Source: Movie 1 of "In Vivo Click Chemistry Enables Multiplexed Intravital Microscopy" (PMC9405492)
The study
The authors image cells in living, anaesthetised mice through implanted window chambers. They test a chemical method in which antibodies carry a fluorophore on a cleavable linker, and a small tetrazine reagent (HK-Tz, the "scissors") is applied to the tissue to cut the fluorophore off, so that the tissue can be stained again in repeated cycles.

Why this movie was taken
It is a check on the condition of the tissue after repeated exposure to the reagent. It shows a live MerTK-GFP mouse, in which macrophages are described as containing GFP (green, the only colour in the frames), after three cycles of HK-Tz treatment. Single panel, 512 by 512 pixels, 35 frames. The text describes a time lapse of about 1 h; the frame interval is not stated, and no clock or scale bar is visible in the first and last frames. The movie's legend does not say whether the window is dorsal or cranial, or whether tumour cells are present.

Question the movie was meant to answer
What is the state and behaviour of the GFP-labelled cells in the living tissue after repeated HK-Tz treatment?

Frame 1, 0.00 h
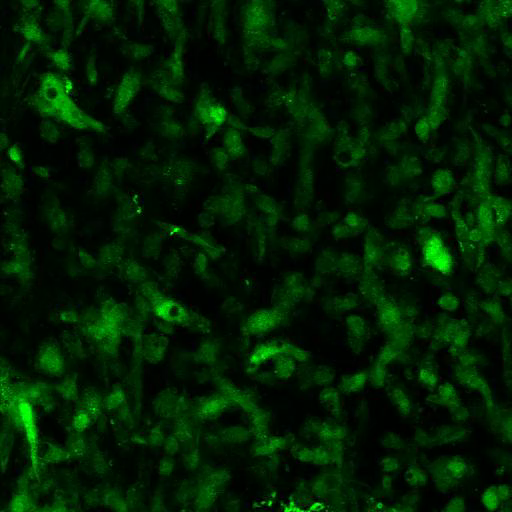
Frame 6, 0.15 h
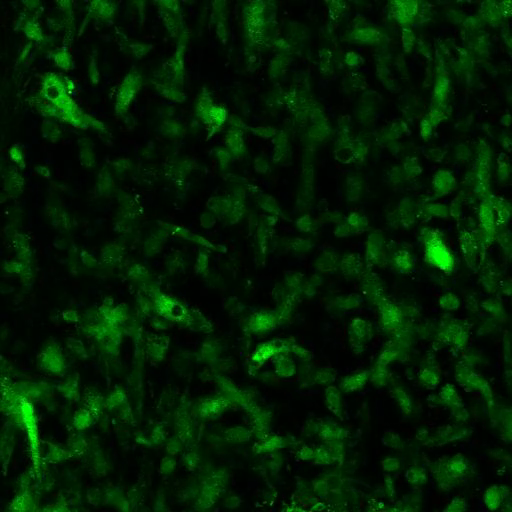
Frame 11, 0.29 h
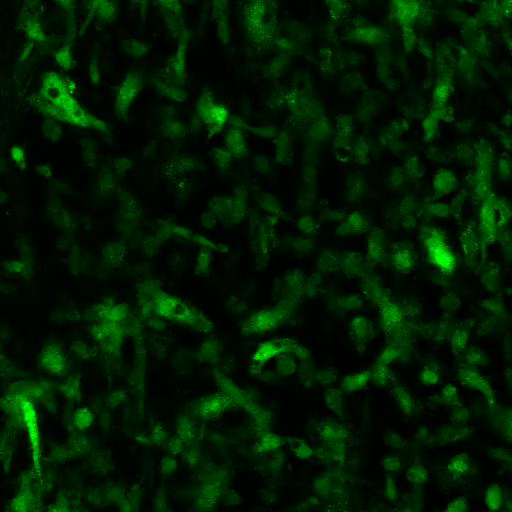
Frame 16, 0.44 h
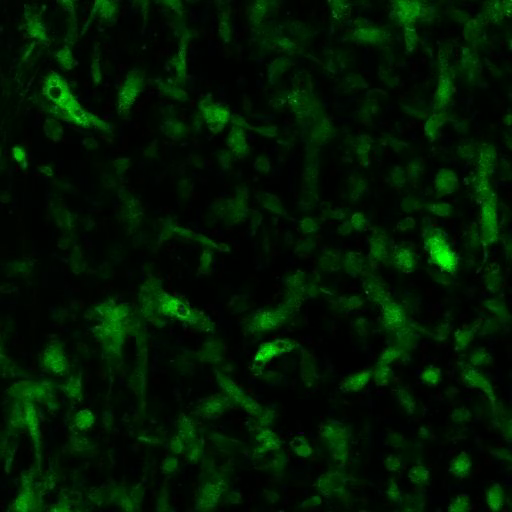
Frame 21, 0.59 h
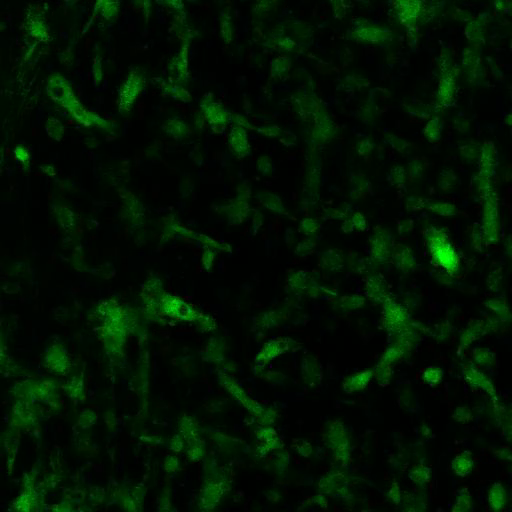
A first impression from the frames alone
A macrophage opens and refills a cell-sized cavity within about seven minutes. Seen: the cell centre loses GFP, leaving a bright rim, then a notched C, and it is filled again by 0.24 h while the neighbouring crescent cell changes little. Known: macrophages make actin-driven circular ruffles and macropinocytic cups that close within minutes. Inference: this could be a cup or a transient vacuole. It could also be an interaction with the crescent cell, because the event sits at their interface. If it is a cup, membrane and actin dynamics still work after three HK-Tz cycles. The cell is later lost from the section and comes back, so the event cannot be followed further.

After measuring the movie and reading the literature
A dark hole briefly crosses one immune cell
One round GFP-labelled cell shows a dark hole for about three frames and then looks solid again, but the focal plane was moving through the tissue during those frames and no depth stack exists, so the movie cannot show whether the cell really opened and closed a cavity.

The decisive tests are missing. No depth stack, fluid marker, actin marker or untreated time lapse exists for this cell, and the movie's return to the starting depth is inconclusive. What follows concerns one event in one cell.

The event is in the pixels. The centre of the round cell beside the crescent holds 89-96 grey levels up to frame 5, falls to 60 and 35 in frames 6 and 7, and is back at 86 and 92 in frames 8 and 9. The rim stays bright, and the crescent and two round neighbours hardly change. Of 123 segmented bright regions, only this one dips by more than 45% in frame 7. The hole is smaller than the cell, about 12 px at most in a body of about 20 px, and it moves: in frame 8 the dark patch is an open notch at the left edge.

What it means is open. The movie is one optical section and tissue moves through it. The whole cell fades from frame 10 and returns from frame 31 as the depth sequence runs backwards. A drifting section could show a cap, a hollow middle and another cap of one unchanging cell. Debris and puncta fade while the hole is present. Over the field, 42 of 239 bright points fade, and the commonest onset, 11 of 42, is frame 6.

Several measurements go against this reading. The onsets spread over frames 4-11, so the drift is continuous rather than a jump. The median image change when the hole appears is barely above the earlier steps. Neighbours are steady, and the same drift produced no equally deep hollow in the other 122 regions. On the return pass the cell is solid in frames 33-35, but those frames match frame 9 to 12 best, so the level of frames 6 and 7 may not have been reached.

A macropinocytic cup fits less well. A cup closing in the plane should go from notch to ring; here the ring comes first. Cultured macropinosomes shrink over about ten minutes (PMC9203271), more slowly than this. The nearest opened work, PMC8355319, follows such cups in three dimensions in culture.

I put a section crossing an existing hollow at about 50%, real reshaping at 34%, and a cup or transient vacuole at 13%; all are inferred. The paper says only that cells were healthy and moving. Figures 2-5 do not show the event, and Figure S6 shows what looks like this field in stills only. The other two movies have no MerTK-GFP cells. The event should not be used as evidence that membrane dynamics survive HK-Tz.

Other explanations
1. Real reshaping of the cell, or of its lobes around a gap: about 34%. For: right edge brightens (63, 73, 69, 76, 91 in frames 4-8) as the left falls (72, 51, 28 in frames 6-8); neighbours stay steady; 1 of 123 regions. Against: a tilted section gives the same edge changes. The crescent changed by only 6%, so interaction with it is unsupported. Needed test: fast z-stack; not available.

2. Macropinocytic or phagocytic cup, or transient vacuole: about 13%. For: macrophages form such structures (PMC8355319, opened). Against: the order is ring, open notch, solid, the reverse of a cup closing in the plane; it would need an en-face crater or a vacuole opening outwards. Cultured macropinosomes shrink to about 20% of volume over 10 min (PMC9203271), slower than refilling in one or two frames. Needed tests: dextran and actin or membrane marker; not available.

3. An unlabelled cell or particle in or over the cell: about 2%; untestable with one colour.

4. Noise, compression, splicing: under 1%. Sharpness has a 4-frame key-frame period, but three successive frames carry the dark patch and frame 7 is darker than both neighbours, so it is not a blend. Bleaching is excluded because the centre recovers.

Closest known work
Nearest opened: PMC8355319, lattice light-sheet imaging of macropinosome formation in cultured macrophages, 5-10 s per volume. Same: macrophage surface forming and sealing hollows. Differs: 3D, membrane and PI3K probes, culture. What would be left as new is only the setting (live mouse, after HK-Tz), and only if the cavity were shown to be dynamic, which it is not.
PMC9203271 (opened): macropinosomes shrink to about 20% of volume between 5 and 15 min after stimulation; marked by dextran, and slower.
PMC5962816 (opened): in vivo macropinocytosis in GFP hemocytes of Drosophila embryos with injected dextran; other species, induced, fluid marker.
PMC7318612 (not opened): axial motion artefacts in single-plane multiphoton imaging and their correction; synaptic imaging in awake mice.
PMC7187339 (not opened): review of motion artefact in multiphoton intravital microscopy.

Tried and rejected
Return-pass matching: inconclusive for frames 34-35, although it gives narrow, orderly results earlier (frame 29 matches 17, frame 31 matches 15). A slower version gave no output. Global decorrelation suggested a steady plane; debris and puncta showed depth change, and I then read it as concentrated at frames 5-8. A count over 239 points did not support that strong form: onsets spread over frames 4-11 with a peak at frame 6, so I narrowed the claim and lowered its probability from 55% to 50%. The 'hole' minimum trace in a check was discarded because its box included the cell edge. Many other dips in the field scan are edges or gaps; the cell near (380,320) shows a faint patchy ring at frame 10, too weak to count as a repeat. Searches for an in vivo mouse equivalent found none, which is not proof of absence.

